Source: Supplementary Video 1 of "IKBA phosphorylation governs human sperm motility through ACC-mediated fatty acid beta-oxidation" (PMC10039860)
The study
The authors ask whether IKBA, an inhibitory protein of the NF-κB pathway, and its phosphorylation have a role in mature human sperm, which do not transcribe or translate genes. They use Bay117082, an inhibitor of IKBA phosphorylation, and measure swimming with computer-assisted sperm analysis (CASA).

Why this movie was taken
It is one of a pair showing live human sperm from a sample with a relatively low starting curvilinear velocity (VCL; in the paper, low means 100 µm/s or less), after 10 min in BWW medium with or without Bay117082 (25 µM is the paper's usual dose). The paper's files disagree on this one: one says untreated, another says with Bay117082, so the treatment is unsure. For CASA, 5 µl of washed sperm suspension is placed in a counting chamber. Single field; no fluorescent marker is described, and the bright objects and the red mark at the lower left edge are not labelled. Frame interval, playback speed and scale are not given.

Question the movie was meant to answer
How do the sperm in this sample swim, in speed and in shape of path, for comparison with the other movie of the pair?

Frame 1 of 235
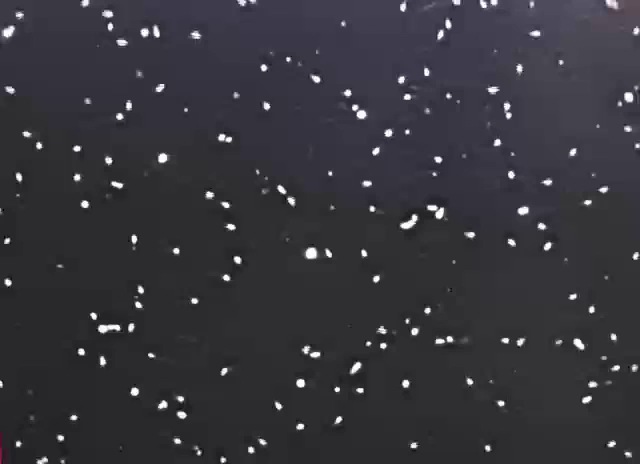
This is a suspension of live human sperm, each a head of compacted, silent DNA driven by a flagellum whose dynein motors slide microtubules using ATP from midpiece mitochondria and from glycolysis along the tail. Because these cells neither transcribe nor translate, they adjust their beat through ions and existing proteins, in other work notably calcium, cAMP and phosphorylation. Elsewhere, phosphorylation of IKBA leads to its degradation and frees NF-κB to act on genes; here any effect on swimming would have to bypass gene expression. Bay117082 tests that idea, although it is not perfectly selective, and whether these cells received it is unsure. The readout is VCL, the speed along the head's actual, wobbling path.

The bright ovals are most likely sperm heads, with flagella mostly too thin and faint to resolve. The cells are dispersed, pointing in many directions, with some pairs and small groups that may be touching or merely overlapping. Fainter heads probably lie outside the focal plane, and a few larger round bodies could be non-sperm round cells, though overexposed heads are possible. A single instant cannot separate swimming cells from immotile ones, so speed and path shape remain open.

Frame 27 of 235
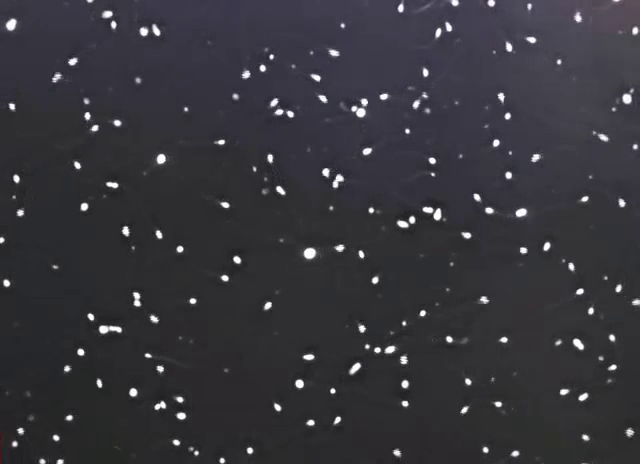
Part of this population is swimming progressively, while many other sperm are not advancing. The sperm that began beside the large round body travels steadily away from it, and another passes close by the same body and continues, each covering roughly ten head lengths on a gently curved or nearly straight path. Such paths fit a fairly symmetric flagellar beat; in other work, strongly calcium-driven asymmetric beating gives tight turns or thrashing, which is not evident in these two tracks.

Many neighbours hold almost the same place, so bulk flow cannot explain the swimmers. They may be dead, short of ATP, or stuck to the chamber with a beating tail. The round bodies also stay put, consistent with non-sperm cells.

Some apparent pairs were temporary: one swimmer appears to cross a stationary sperm and separate. The comb-edged heads are probably fast cells distorted by interlaced video. Without time and scale, VCL and any Bay117082 effect remain unresolved.

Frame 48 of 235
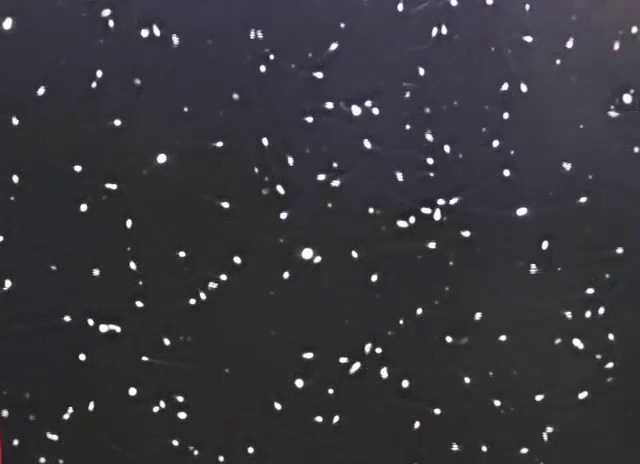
Motility here is graded: these sperm are not simply swimming or still. Three heads that began almost together draw apart over the same interval. One covers about eleven head lengths toward the large central round body, one about seven, and the third only about two. The third is not idle: its head swings from side to side by about 0.3 head length, at least as widely as the two fast heads, so its winding path is twice its net progress. Its flagellum is beating but turns little of that motion into advance, perhaps because of a poor waveform or drag against the glass, with less need to invoke a simple lack of ATP. All three share medium and chamber, so the difference lies in the cells or their contact with the surface.

The fast cells hold nearly straight courses. Two cross beside a slow-moving or immotile sperm and carry on with little change of heading, as does another skirting the central round body, so these passages show no sign of lasting attachment. The sperm at the crossing ends up turned and slightly displaced, perhaps jostled by contact or local flow, or by its own weak beat. I see no tight circling or thrashing in these tracks. Because VCL follows the wobble, the creeper's VCL would exceed what its net progress suggests.

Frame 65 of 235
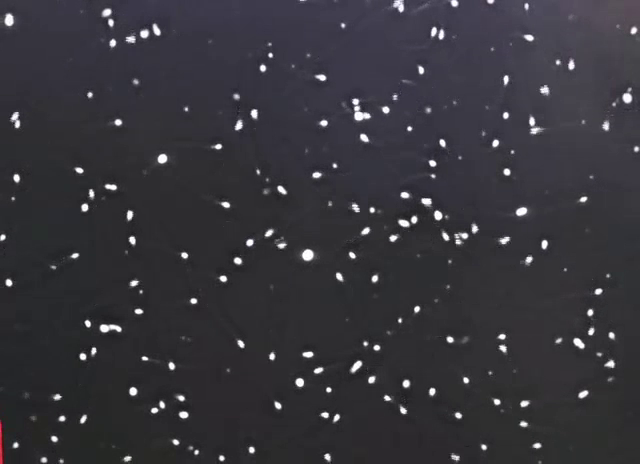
The swimmers are sustaining their beat rather than moving in bursts. The sperm that had just skirted the central round body draws away from it in even steps along a gently curved line. Nearby, one sperm heads steadily toward that body's level for about nine head lengths while another leaves in nearly the opposite direction. At this scale viscosity stops a sperm almost at once, so continued progress means dyneins are burning ATP without a visible pause. The opposed headings give no hint of flow or a shared attractant.

In the crowded group beyond the round body, two sperm appear to pass through in different directions and emerge, though their identities blur at the crossing; a faster one skirts it. The grouping therefore looks largely like traffic around stationary cells, not agglutination.

Above it, one head swings through different orientations with less than a head length of travel. Its winding path is about three times its net advance, and it has crept nearly three head lengths in one direction since early in the movie. It is therefore a beating cell that gains little ground rather than one firmly tethered by its head, and rotation by passing flow is an unlikely cause.

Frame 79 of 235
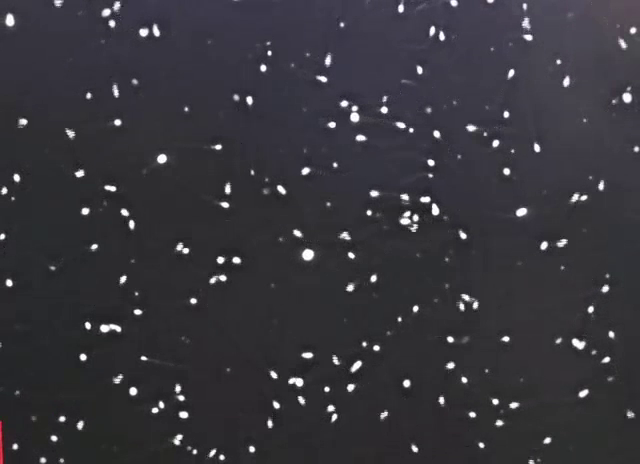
Encounters are mostly leaving these swimmers' beat and steering intact. Beside the large central round body, one sperm passes above it while another comes up along its flank the opposite way. They brush past each other and both separate, each covering about seven head lengths. A third leaves the crowded group at similar speed and threads between two stationary sperm on a nearly straight course. Such matched progress suggests comparable thrust, though beat frequency and wobble remain unresolved.

A slower sperm bends around the smaller round body below, travelling about three head lengths from one side to the other. Contact and fluid drag near that surface could turn it without a change in flagellar signalling, although its own beat could also be asymmetric.

The crowded group gains arrivals as others leave, and three swimmers newly converge beyond it. Traffic still explains the grouping better than adhesion, but whether these three separate is not yet visible.

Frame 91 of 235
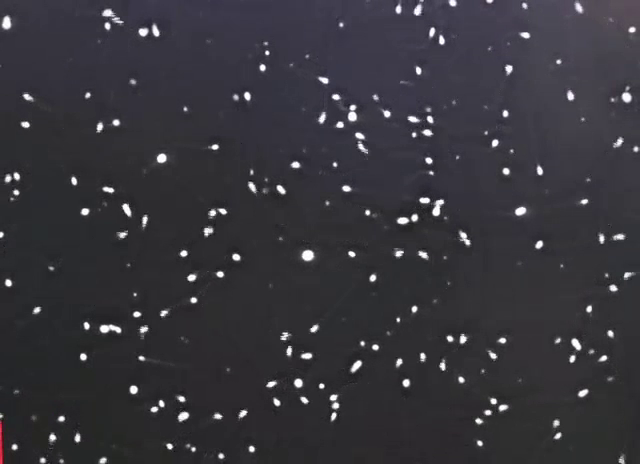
The three converging sperm did not stick together. One separates first and swims toward the large round body for roughly eight head lengths. The other two run almost side by side, then diverge, one passing a stationary sperm without stopping. Any contact was therefore too brief or weak to hold them against their flagellar thrust, which further weakens agglutination as an explanation for such clusters.

The sperm that came along the round body's flank keeps moving away in nearly even steps, implying steady dynein work and a beat without strong net bias. The sperm that crossed above the body now approaches the first departing swimmer almost head-on; their encounter is still to come. A cell that left the crowded group overlaps a stationary sperm it has just reached.

Above these tracks, another sperm advances only about half as far, again supporting graded motility. Its lower output could reflect a weaker beat or more drag near the glass; head displacement alone cannot separate these.

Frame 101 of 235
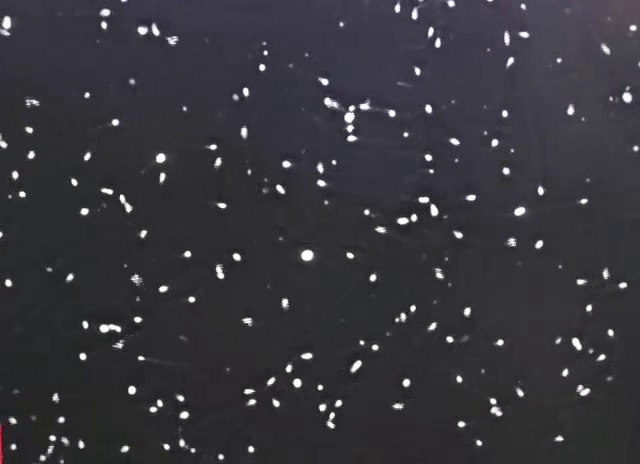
The flagella drive these sperm through collisions without stalling, even head-on ones. The two approaching swimmers right of the large central round body meet, pass within a head width, and draw apart in opposite directions, each covering about six head lengths. Both courses tilt around the meeting, consistent with contact or each cell's flow turning the other, with no change in flagellar signalling needed. The sperm overlapping a stationary cell also pulls clear.

Above the body, a slower sperm advances in small, even steps, about three head lengths, while a neighbour descending toward it covers roughly twice that. This steady creep suggests weaker thrust or greater drag, not an intermittent beat. The two are about to meet.

Beneath the upper round body, a fast sperm slips past two slow or immotile ones. They end up stacked below it, shifted by about a head length. Jostling, flow or weak beating could move them; adhesion to the body is not shown.

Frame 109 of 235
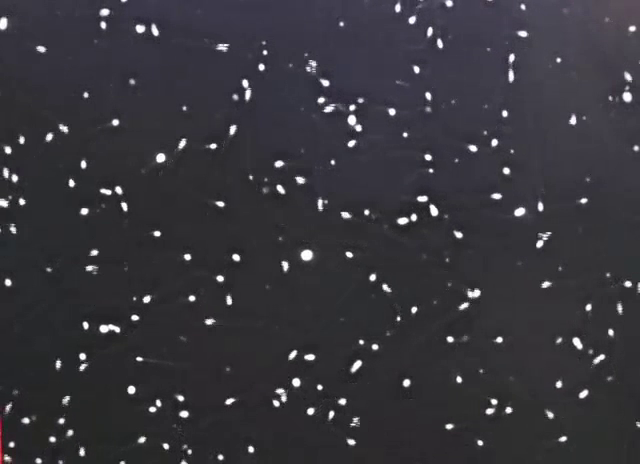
The meeting set up above the large central round body ends in separation, so these sperm keep crossing without lasting attachment. The two overlap briefly, then one moves sideways about two and a half head lengths and the other down about four. Their identities blur at the overlap, but the speed difference matches the earlier tracks, suggesting that contact cost neither much thrust.

To the left, one sperm rises past a bright rounded body and veers obliquely along its side. That body trails a faint tail-like thread, so it may be an immotile or tethered sperm rather than a round cell. Another swimmer slides off a stationary head, while two on opposing courses draw level. The turn at the body is probably steric or hydrodynamic, with no calcium-driven change in beat needed.

Slower neighbours advance only about two head lengths, keeping motility graded. Right of the central body, three swimmers are newly converging, their outcome still open.

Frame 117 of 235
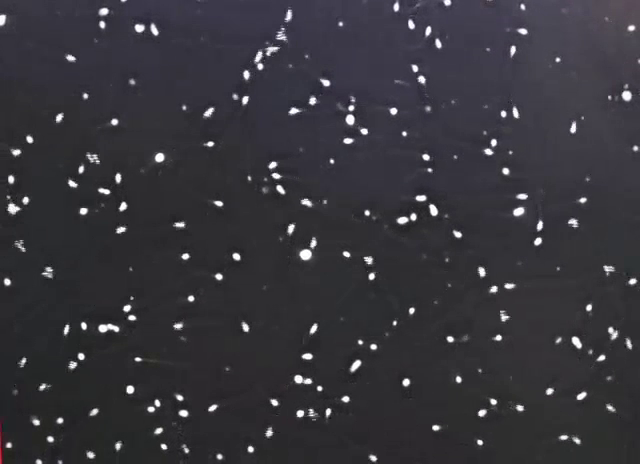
These swimmers recover a straight course after being turned. The sperm that had veered along the tailed bright body now leaves it for about four to five head lengths without curling further. That supports a brief steric or hydrodynamic deflection over a lasting calcium-driven asymmetry of the flagellar beat, while the tailed body itself stays put.

Above, a faster sperm overtakes another travelling the same way. They merge, run side by side, then separate, the faster gaining about four head lengths while its neighbour creeps roughly one. In shared fluid, this again points to cell-to-cell differences in thrust or drag.

Beside the central round body, two sperm pass in opposite directions at similar speed; the descending one has just reached the body.

The three convergers to its right now appear separated, though identities blurred and a fourth has arrived, so sticking looks unlikely. Near the overtaking pair, swimmers from several directions are converging; their outcome is open.

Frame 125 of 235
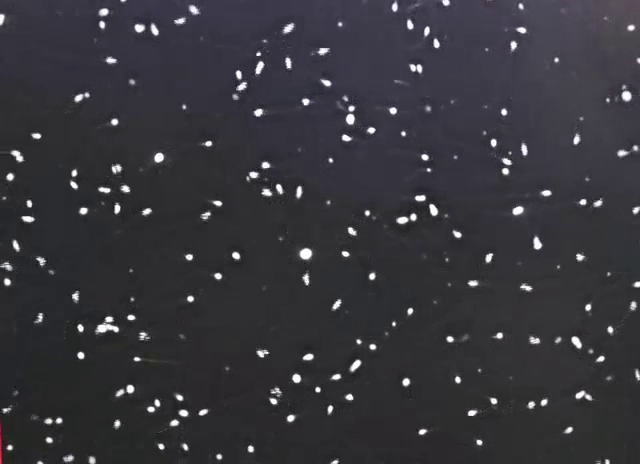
These sperm keep beating through obstacles, and the convergence flagged last time is dispersing instead of clumping. From that upper cluster, one sperm leaves sideways for about five to six head lengths and another moves down, though some identities blur where tracks cross. A third swims up past a faint, stationary head. Thrust therefore still outweighs any brief adhesion.

The sperm that had reached the central round body slips around its flank and emerges on the far side, about four head lengths on, so the body diverted it without trapping it. The sperm it passed keeps ascending at a similar pace. A third swims sideways across a stationary sperm and comes clear.

Toward the tailed bright body, a fast sperm crosses beside one that creeps only about a head length, while another advances around three. This supports stable differences in flagellar output or drag between cells. I see no tight circling; beat frequency and VCL, and so any Bay117082 effect, remain unresolved.

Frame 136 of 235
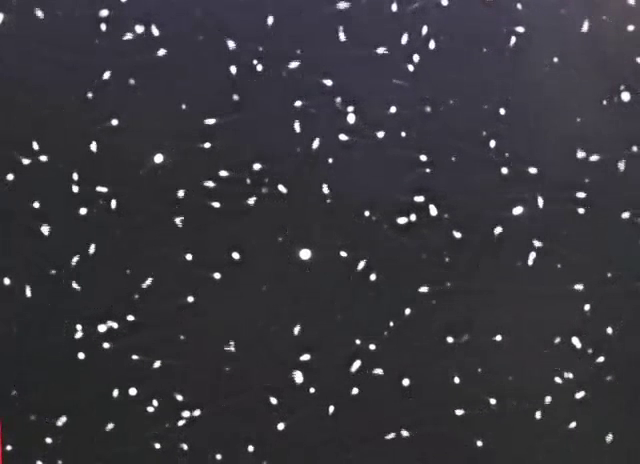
These sperm are sorting themselves by thrust and heading, so a loose group between the tailed bright body and the central round body comes apart. Two members run the same way, the trailing one covering about six head lengths and overtaking a neighbour that covers three. A third climbs away about five, a fourth creeps roughly one, and a fifth barely moves. Cells stuck together would have moved as a unit, so this again argues against agglutination.

Nearby, one sperm slides closely past a stationary head with a visible tail thread. It bends slightly but continues about five head lengths, while the stationary cell barely shifts, suggesting that it is held to the glass. Two others pass close together below the tailed body, then separate at unequal speeds.

The sperm that rounded the central body swims away almost straight, so its beat shows no lasting bias. With outputs this varied, a low sample-average VCL could reflect many weak swimmers rather than uniformly slow cells.

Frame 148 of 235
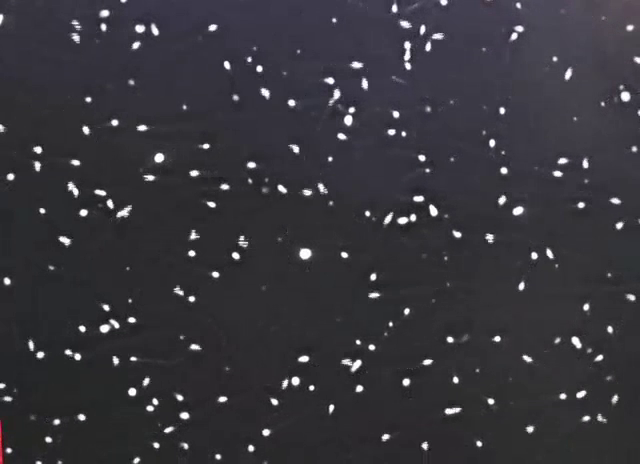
The faster sperm hold a similar, steady output whatever their heading. Between the tailed bright body and the cells below it, three swimmers each cover about seven to eight head lengths in different directions: one up past a stationary head, one obliquely across another stationary sperm and clear of it, and one toward the central round body's neighbours. Their nearly straight, even progress fits continuous dynein work and a beat with little lasting bias.

Nearby, two sperm pass in opposite directions and separate, covering about seven and five head lengths, while a neighbour creeps only three. To the left, a faster sperm closes on another going the same way until they overlap; whether they part is not yet visible, so adhesion is still possible there. Another swimmer reaches a stationary head below and overlaps it.

The sperm with the long visible tail scarcely moves in this interval, but it has edged headfirst by one to two head lengths since the start, with its tail trailing. It may therefore have a very weak beat or a partial hold on the glass, though passive drift is not excluded. Without frame interval or scale, these distances rank the cells but cannot give VCL or reveal a Bay117082 effect.

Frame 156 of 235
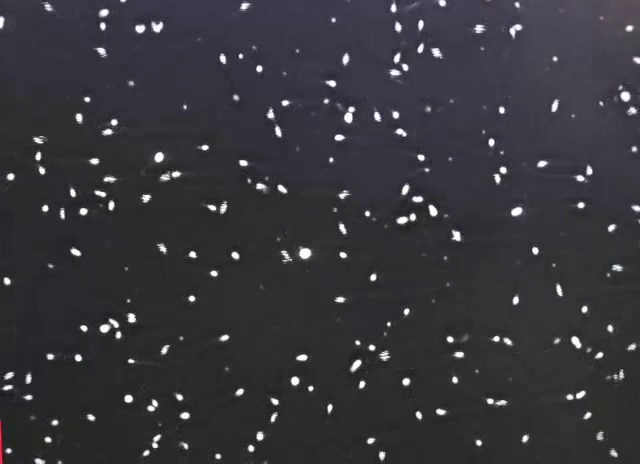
These sperm keep generating enough thrust to break away from neighbours, including the pair left overlapping earlier. Beneath the tailed bright body, those two separate while heading the same way: the leader gains about five head lengths and meets a slow sperm creeping the opposite way, while the other covers about three. Their unequal progress is what an overtaking should produce and weakens adhesion as an explanation. Lower down, another swimmer pulls clear of the stationary head it overlapped.

Three more sperm each advance about five head lengths on different courses. One passes a stationary head, one climbs away, and one arrives beside the central round body. Their even progress fits sustained dynein work. A neighbour creeps less than two head lengths while its head changes orientation, so its flagellum is beating but yields little advance, perhaps because of its waveform or drag near the glass.

Above, two opposing swimmers meet and then lie slightly apart, but their identities blur, so passing and mutual turning both remain possible. Two others enter the small lower-left group, whose stationary members barely move; whether the arrivals leave is open.

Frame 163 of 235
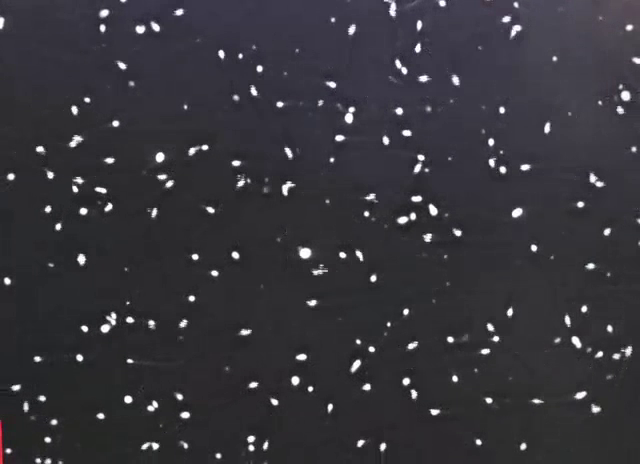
The flagella are still pulling these sperm out of close encounters, while slow or stationary neighbours stay behind. Below the tailed bright body, two heads merge and separate, one climbing about five head lengths to a stationary sperm and the other creeping sideways about two. Their headings fit opposing swimmers crossing, although identities blur while they overlap.

A swimmer beside the central round body slips beneath it and emerges beyond after about five head lengths. That modest bend fits steric or hydrodynamic steering, with no calcium-driven change in beat required.

One sperm pulls free of a nearly stationary head beside the small lower-left group, while another climbs slowly alongside the group's members and remains there. Sticking is unlikely for the first and unresolved for the second.

Farther above that group, another head flips between orientations while advancing about a head length. It is not tethered: the same cell has crept about eleven head lengths on a steady heading since it entered at the edge of the field. Its flagellum swings the head but converts little of that into progress. Upper left of the central body, a swimmer has just overlapped a neighbour; whether they part is not yet visible.

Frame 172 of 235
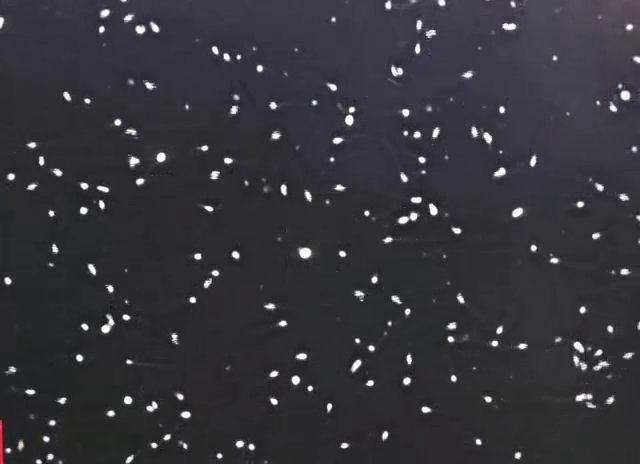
The sperm are still pulling free of the contacts left unresolved, so these groupings keep looking like traffic and not agglutination. Upper left of the central round body, the overlapping swimmer separates and runs on for about six head lengths. One sperm climbs off the small lower-left group, probably the slow one that had lingered there; its stationary members remain.

Beneath the tailed bright body, two close neighbours part in opposite directions, one covering about six head lengths and the other roughly three, again implying unequal thrust or drag. A third sperm climbs up to the slower one and brushes past it in steady steps, then overlaps another creeping toward the tailed body; that outcome is open.

To the right, a swimmer rounds a stationary head and climbs away about seven head lengths. Lower down, another passes one stationary head and reaches the next. Neither stalls, which fits sustained dynein work and steric or hydrodynamic steering. At the far lower right, several sperm have newly converged.

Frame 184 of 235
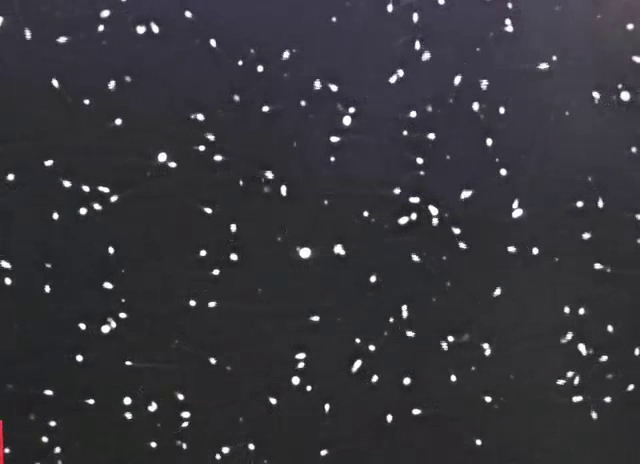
The sperm's flagella are loosening the newly converged group at the far lower right, so sticking explains little of it. One sperm climbs out toward a stationary head, one descends, and a third edges outward about three head lengths, although identities blur in the middle. At least two members barely move, probably immotile or held to the glass, and another swimmer is arriving in even steps.

Nearby, two sperm cross paths, one climbing to each side, and each covers about seven head lengths on a nearly straight course. That matched output again fits sustained dynein work with little beat bias. Another skirts a stationary head and continues, bent only slightly.

One contact differs: a slow sperm slides onto a nearly stationary head and remains beside it, both shifting by roughly a head length. Weak thrust, drag or some adhesion could keep them together, so attachment cannot be excluded. Above, a swimmer has just reached a large bright oval; its outcome is open.

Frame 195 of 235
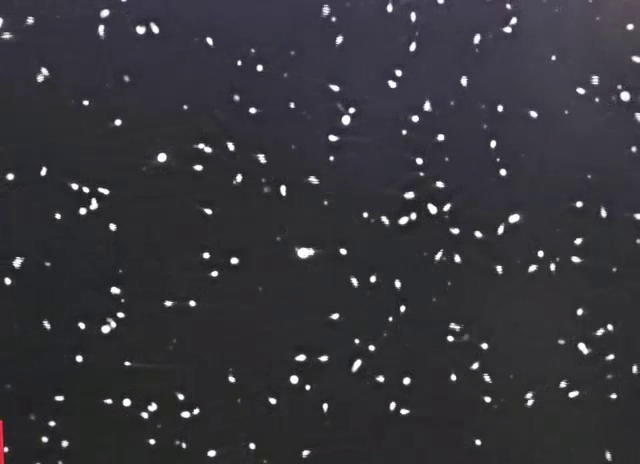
The sperm's flagella resolve several pending contacts, but one pair now stays together. The swimmer that had reached the large bright oval slips over its edge and emerges on the far side, so the oval diverted it without trapping it. The overlapping cluster beside the central round body also opens: one sperm swims onto the body, another leaves down the opposite way, and the third hardly moves.

Below and to the right, a sperm that had been touching a nearly stationary head creeps two to three head lengths away, while a faster one crosses its path and continues about seven. If it is the lingering contact noted last time, adhesion there was weak.

From the far lower right group, by contrast, two sperm travel side by side for about five head lengths and remain close. Matched speed and heading, hydrodynamic coupling or attachment could each explain this, so some adhesion remains possible. Above them, two swimmers are converging on a slow or stationary head.

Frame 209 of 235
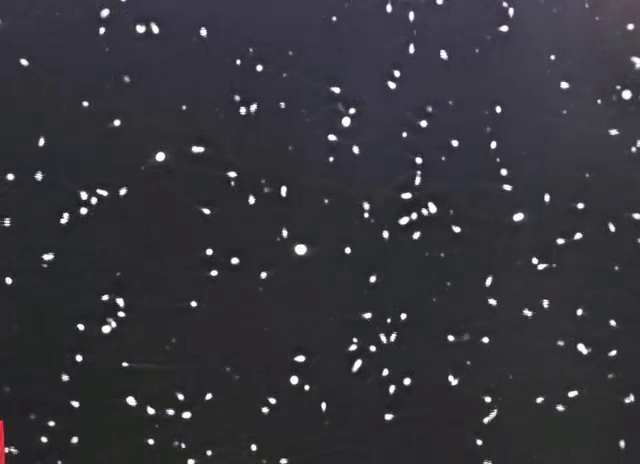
The sperm's flagella now separate the pair that had stayed together at the lower right. Its members fan out until one is about six head lengths from the other, so lasting attachment no longer explains their joint travel. A passing match in speed and heading, or brief hydrodynamic coupling, fits better. One now meets a climbing sperm; that outcome is open.

At the stationary head above them, one visitor climbs away about seven head lengths and another leaves obliquely, while a slow sperm takes their place beside it. Near the central round body, the overlapping swimmer appears to emerge on the far side.

Output stays graded: one sperm runs about ten head lengths while a neighbour creeps roughly three onto a stationary head, where weak thrust makes prolonged contact more likely. To the left, a fast sperm crosses a stationary head with its course intact and draws level with another swimmer, whether to pass or collide is not yet visible.

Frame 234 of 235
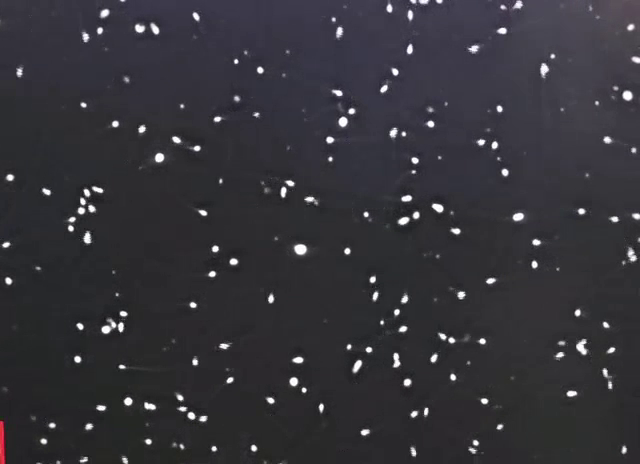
As the movie closes, the fast sperm are still driving themselves apart, so motility has not visibly flagged. At the lower right, the meeting left open separates, one sperm descending while the other climbs past a stationary head. The climber then meets a descending swimmer; they merge briefly and part, though identities blur, and one reaches a stationary bright oval, where its outcome stays open. Another sperm has just slipped around that same oval and swum on. A faster sperm crosses another stationary head and continues for about a dozen head lengths, consistent with steady dynein work.

The clearest exception lies to the left of the tailed bright body. There, slow heads jostle between two stationary bodies without getting clear, while others creep up to the edge. Weak net thrust could keep them in prolonged contact; some adhesion is also possible. Slow thrust need not trap a cell, however: one slow sperm leaves a stationary head at the lower right for about six head lengths, and another creeps about three off a head beside the tailed bright body.

Overall, this sample mixes nearly straight swimmers, slow creepers and many stationary cells, with no clear hyperactivated circling and no large agglutinate. Without time, scale or certain treatment, the movie alone cannot give VCL or assign this pattern to Bay117082.

